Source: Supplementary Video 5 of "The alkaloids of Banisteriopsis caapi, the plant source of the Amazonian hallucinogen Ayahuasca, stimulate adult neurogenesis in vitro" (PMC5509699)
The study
The authors take neural stem cells from two regions of the adult mouse brain, the subventricular zone and the subgranular zone of the hippocampus, grow them as floating balls of cells (neurospheres), and test what four β-carboline alkaloids of the plant Banisteriopsis caapi (harmol, harmine, harmaline, tetrahydroharmine) do to them.

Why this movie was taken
It belongs to the migration assay, a set of five movies (untreated basal culture and one per alkaloid). This one is the tetrahydroharmine culture (1 µM in the study). Single neurospheres were picked and plated on 8-well slides under differentiation conditions. Single-panel phase-contrast time-lapse, 4× objective, 37 °C, no fluorescent marker. Images were taken every 60 min, with cultures followed for 48–72 h; movies are shown at 5 frames per second. This file has 30 frames; whether each is one hourly image is not stated. No clock or scale bar is visible. Which brain region this sphere came from is not stated.

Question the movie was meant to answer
With tetrahydroharmine present, do cells change position relative to the edge of the plated sphere, and if so how far?

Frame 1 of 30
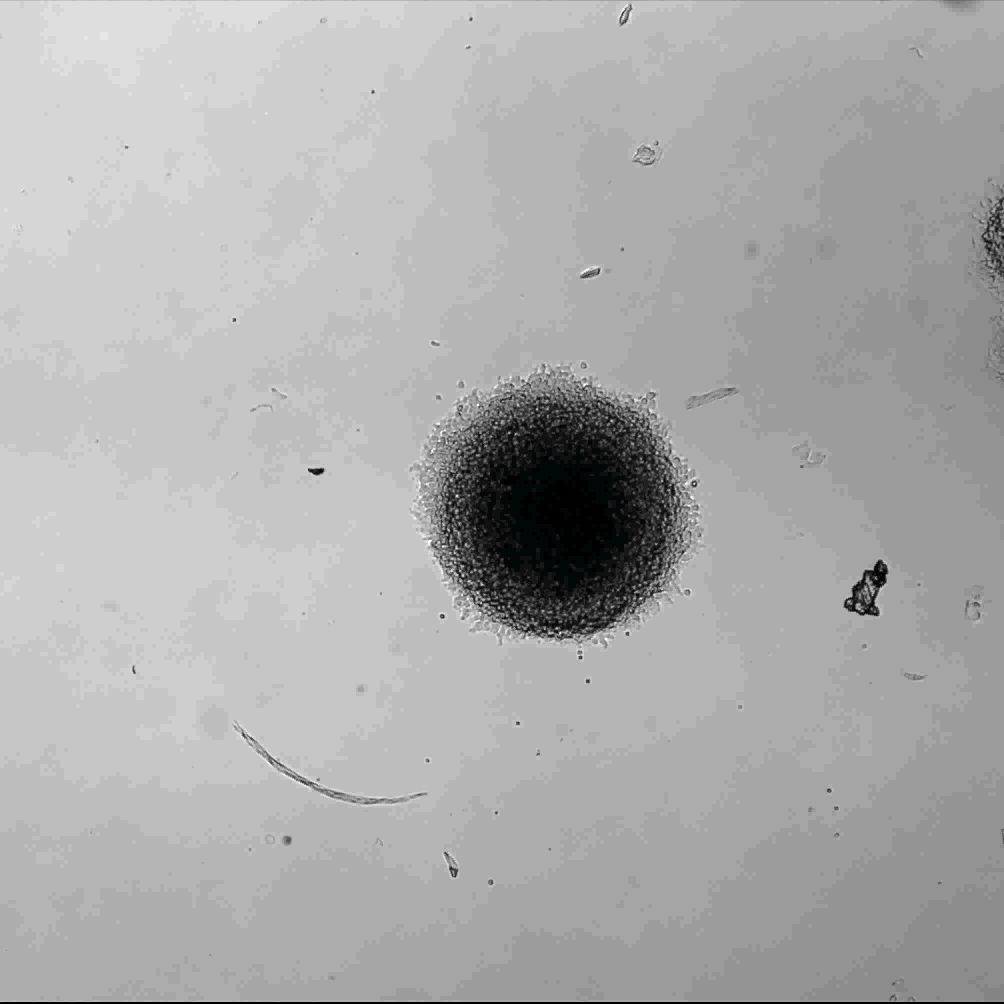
The neural stem and progenitor cells here form a neurosphere, a clonal or aggregated ball held together by cell-cell adhesion, notably cadherins. Growth factors such as EGF and FGF2 normally keep such cells dividing in suspension. On an adhesive surface under differentiation conditions, neurospheres generally flatten: peripheral cells grip the substrate through integrins, push out actin-driven processes and crawl away radially, often with neuroblasts travelling along a carpet of glia-like cells. The experiment asks how far cells get from the sphere's edge when tetrahydroharmine is present. In other work this alkaloid weakly inhibits serotonin reuptake and monoamine oxidase A, but a route from those targets to motility is a guess.

At this point the cells are still almost entirely in the sphere. Its centre is opaque because many cell layers block the light, so nothing can be said about viability there. The rim thins to a layer where single rounded cells resolve, and some of these bulge or send short, blunt protrusions outward all round, which suggests the sphere has settled and its outer cells are probably just beginning to attach. The surrounding substrate carries no migrating cells, so this edge serves as the baseline. Part of another cell mass lies at the field's margin and could later contribute cells or attractive cues.

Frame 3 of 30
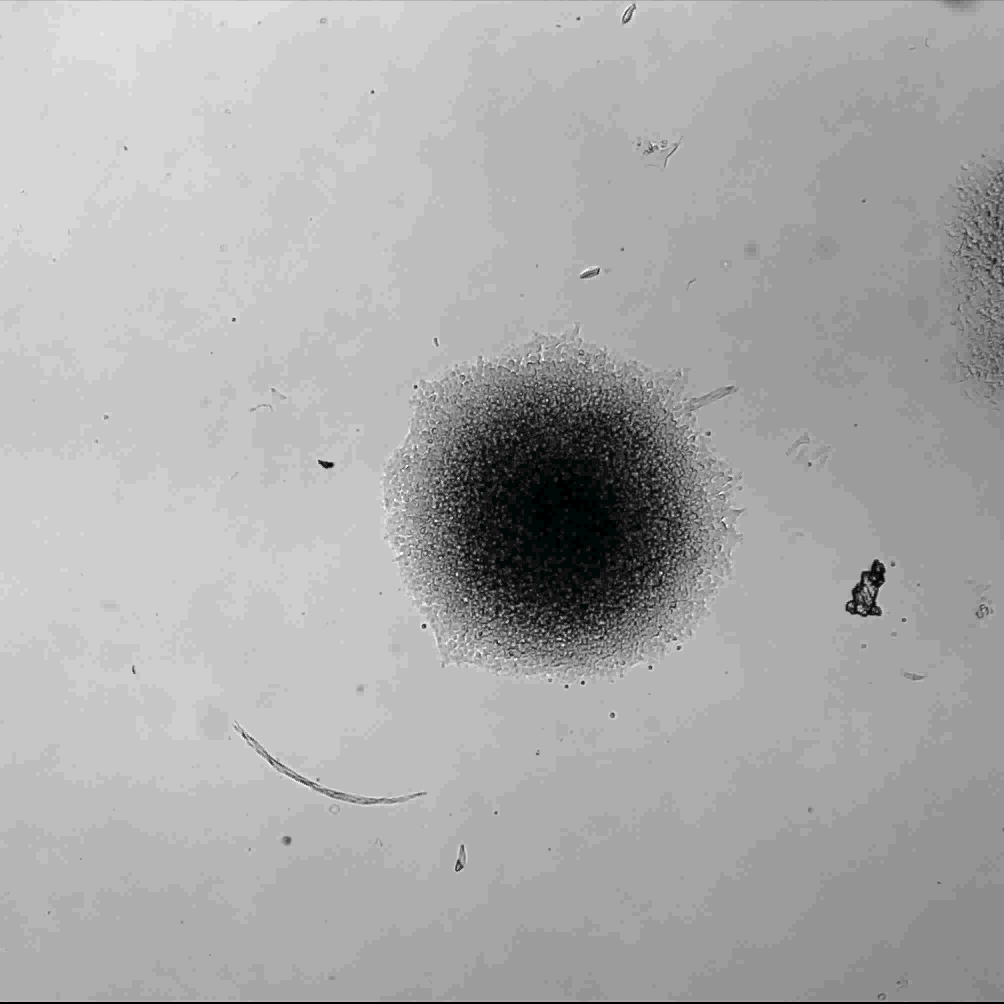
The neurosphere is spreading over the substrate as cell-substrate adhesion begins to compete with the cell-cell adhesion that kept it round, much as a droplet wets a surface. Its diameter grows by roughly a quarter, at a similar pace in both steps and on all sides. The steep, overhanging margin gives way to a broad, thin skirt, and the opaque core shrinks, so cells are redistributing from height into width. If frames are hourly, division is far too slow to explain this.

Edge cells now extend pointed processes, which fits integrin-anchored, actin-driven traction, but nearly all stay joined to the sheet. This is collective spreading, with little or no individual escape yet. The neighbouring mass also expands, and a small isolated cell or cluster changes from rounded to spread with processes, so the surface supports attachment generally. Without the untreated culture alongside, none of this can be credited to tetrahydroharmine.

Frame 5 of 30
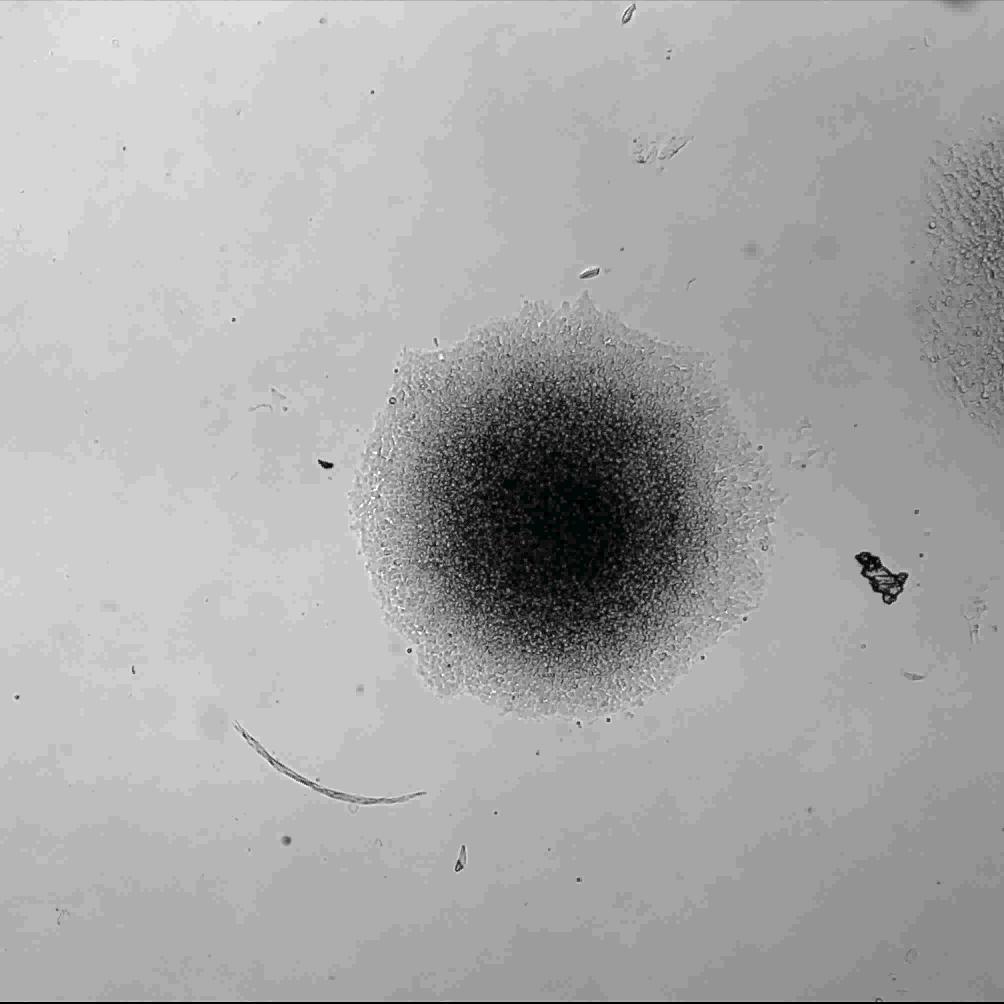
The neurosphere keeps feeding its outer cells into an advancing sheet, and the front has not clearly slowed. Its diameter grows by just under a fifth in two nearly equal steps, so the edge covers roughly the same distance per frame as before. Purely passive wetting would be expected to slow as the sphere flattens. A steady pace therefore leans toward active crawling, probably by integrin-anchored edge and skirt cells, with the core supplying cells, although the stretch is short.

The skirt widens into a thin zone of separately visible cells. Those on the side facing the neighbouring mass look elongated and loosely packed, but uneven illumination gives that side stronger relief, so looser contacts there cannot be inferred. The core remains dense but transmits slightly more light, consistent with continued thinning. The cells still advance as one front, overrunning a fibre, with no clear single-cell escape.

A large particle well ahead of the front turns and shifts before any cell of the sheet reaches it, so loose objects can also be moved by the medium. The neighbouring mass spreads too, so bias toward it cannot be inferred from the nearly circular outline.

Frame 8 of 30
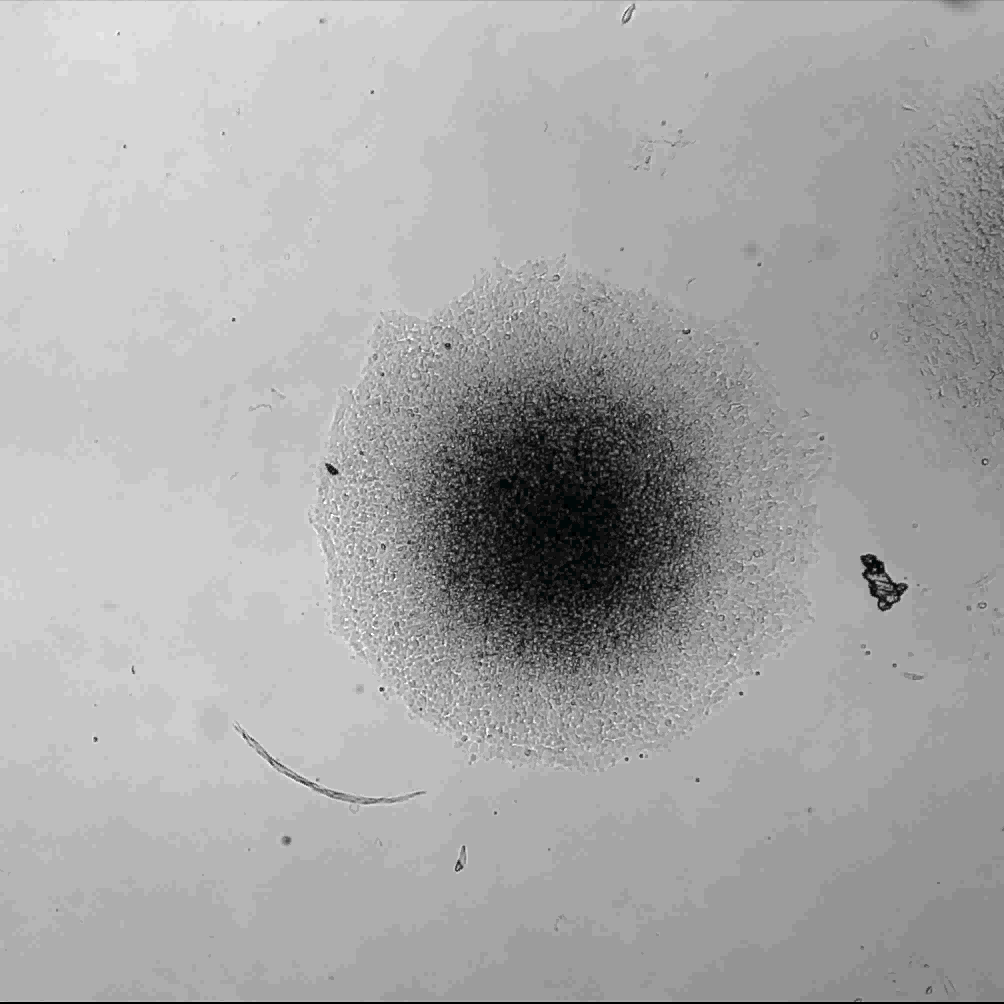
The neurosphere keeps turning height into width, but its front is starting to slow. Diameter grows by about a fifth again, now over three steps rather than two, with slightly smaller gains toward the end. This weakens my earlier argument that a steady pace favoured crawling over passive wetting: a shrinking supply from the core, or greater spreading of each cell, could also slow the edge.

The front begins to handle what it meets. A particle at its edge turns and shifts slightly inward as the sheet passes it, and another reorients on contact before disappearing from that spot. Integrin-linked actin flow could pull such objects rearward, and the timing with contact favours this. It is not decisive, because loose particles in this well also turned earlier without touching the sheet.

The skirt is now a wide band of individually resolvable cells around a smaller dense core. Its margin is smooth in some arcs and ragged with processes facing the neighbouring mass, where the sheet has also reached a few small, spread cells. Cells still advance together, without clear escape, while the gap between the two masses narrows from both sides.

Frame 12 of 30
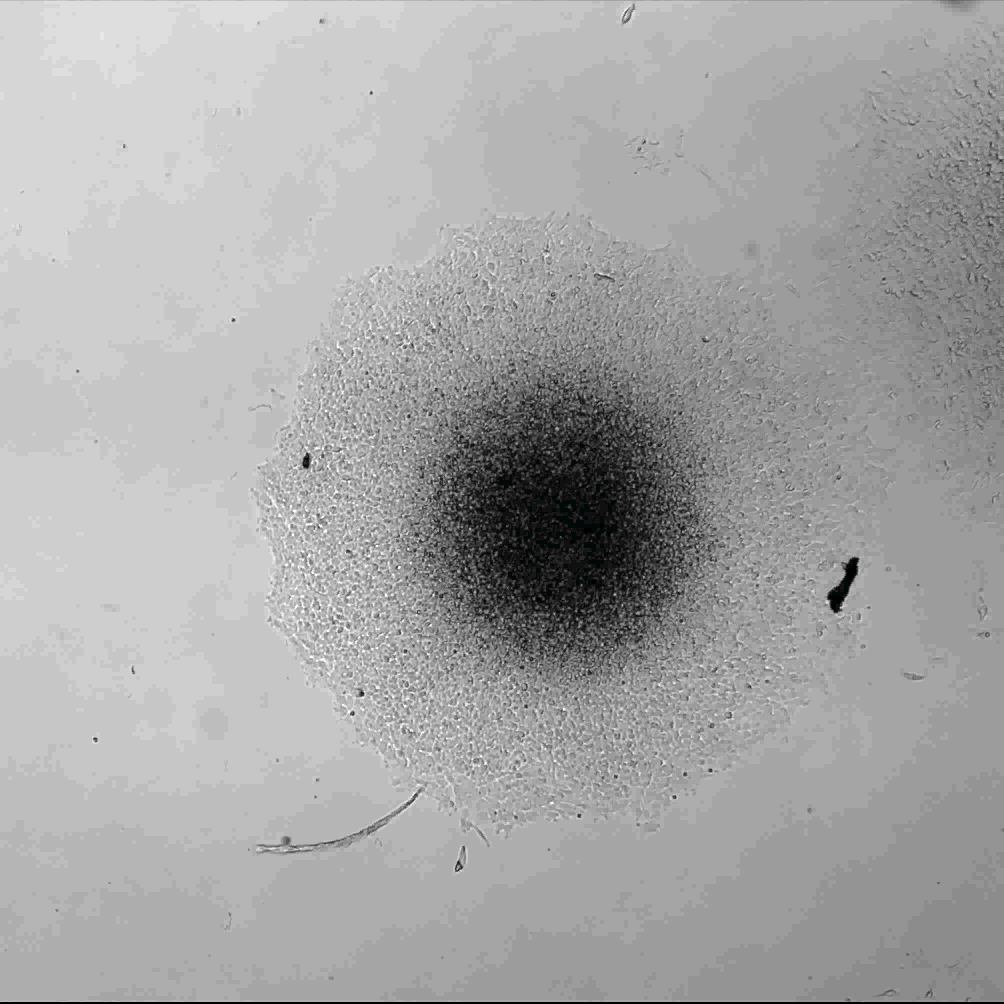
The outer cells keep pulling the neurosphere into a wider sheet. Its diameter grows by about a fifth in four steps, so the edge now covers roughly a fifth less distance per frame than in the previous interval, and the slowing noted at frame 8 has continued.

A dark particle on the sheet works as a tracer. It moves outward only about half as far as the nearby edge and is left well inside. If it rides with the cells beneath, they are flowing outward too, but more slowly than the front, so the sheet is stretching and thinning as the core, now slightly smaller, supplies cells.

Once the edge reaches the fibre and the large particle, both swing round, and the particle shifts inward. Cell traction is likely, but both moved in the same step, so a medium disturbance is possible.

Facing the neighbouring mass, cells look elongated, often radially aligned and loosely spaced, and the margin becomes indistinct, while the opposite edge looks like close-packed cobblestones. Uneven illumination exaggerates this difference, so a local loosening of contacts remains a guess. The two fronts have almost met.

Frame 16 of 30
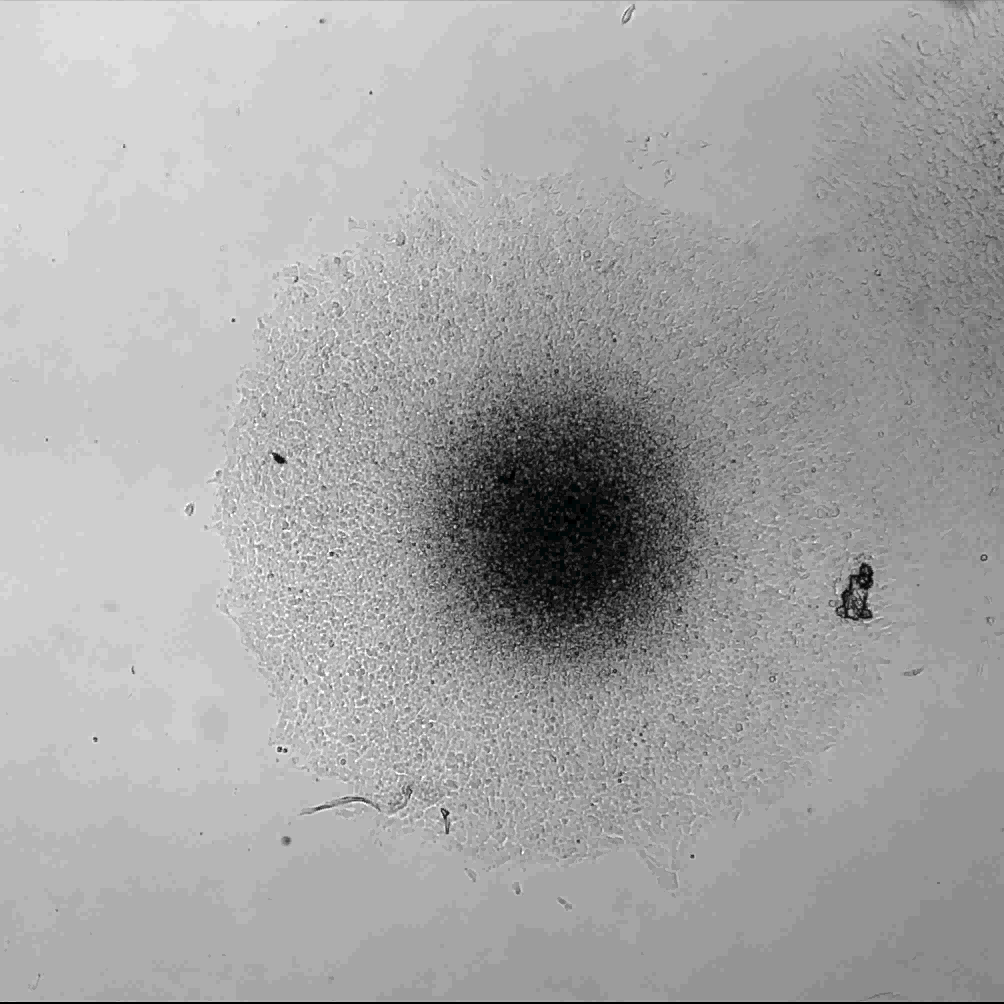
Individual cells are now starting to leave the neurosphere's edge, while the sheet behind them keeps spreading at an almost unchanged pace. At the free margin, away from the neighbouring mass, an edge cell extends, elongates just ahead of the front, then sits detached as a compact cell. A few more separate at the lower edge, all close to the sheet. Their cadherin contacts have probably weakened enough for integrin-based traction to win.

Diameter grows by about a sixth in four steps. That is a smaller share of a larger sheet, but nearly the same distance per frame as in the previous interval, so the early slowing has levelled off. The tracer particle moves outward about three-fifths as far as the nearby edge, up from about half, so the sheet there is still stretching, but slightly less steeply. The core shrinks only slightly, yet the front is not visibly held back by its supply.

Cells hold and curl the fibre's inner end while its free end swings back and forth, so medium flow probably adds to traction. The two masses now meet along part of their facing edges, where the boundary is blurred, so the front can no longer be measured reliably there.

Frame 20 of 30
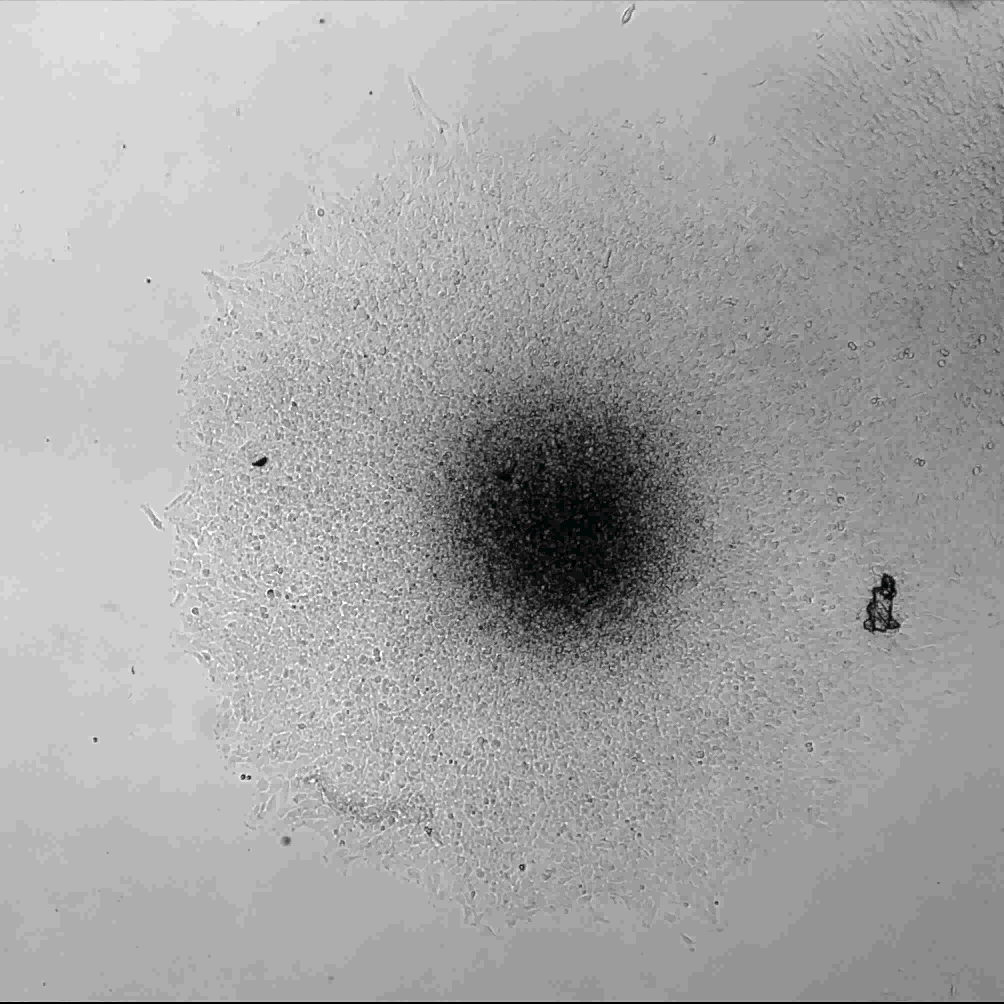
The neurosphere's outer cells still pull the sheet outward at a steady pace: between its free upper and lower edges, diameter grows by about a seventh in four steps, which is the same distance per frame as in the previous interval. The tracer particle now moves only about a third as far as the nearby edge, so stretching has steepened. The dense core loses a little under a tenth of its dark area, so it probably still supplies some cells, with spreading and thinning of skirt cells covering the rest.

At the upper margin, elongated cells form a spike that lengthens step by step ahead of the front, resembling leader cells in other migrating sheets. One detached cell changes from compact to elongated and keeps ahead, yet gains little on the sheet.

The sheet draws in and overruns the fibre, while the large particle now rides steadily outward, supporting cell transport over medium flow. Toward the merged neighbouring mass, more small round cells appear, some paired; they could be dividing, dying or loosely attached.

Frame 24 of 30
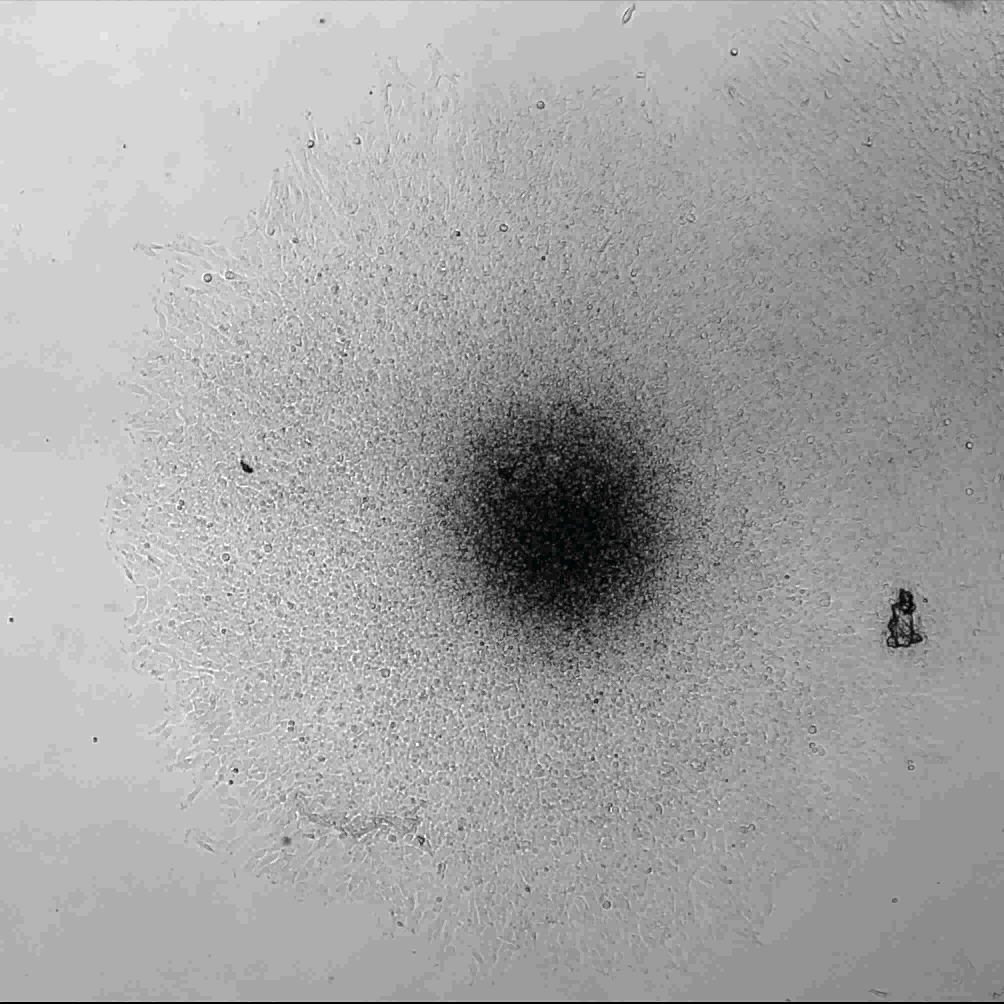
The neurosphere's free margin is loosening from a cohesive front into a fringe of elongated, radially aligned cells, while the sheet as a whole keeps advancing. Diameter grows by about an eighth in four steps, so the front covers the same distance per frame as before. The upper spike broadens as more elongated cells fill in beside and behind it, and similar projections extend elsewhere along the free edge. The leading cells probably loosen neighbour contacts as they pull on integrin adhesions.

Detachment did not carry cells far: the single cells that were just ahead at frame 20 are no longer separate, as the sheet has reached and probably reabsorbed them.

The tracer particle moves outward only about a quarter as far as the nearby edge, so if it still follows the cells beneath, stretching is now concentrated toward the rim, with the core shrinking slightly.

Round cells now dot the free side too and rarely keep their positions between frames. Some are probably loose, but brief mitotic rounding would look similar.

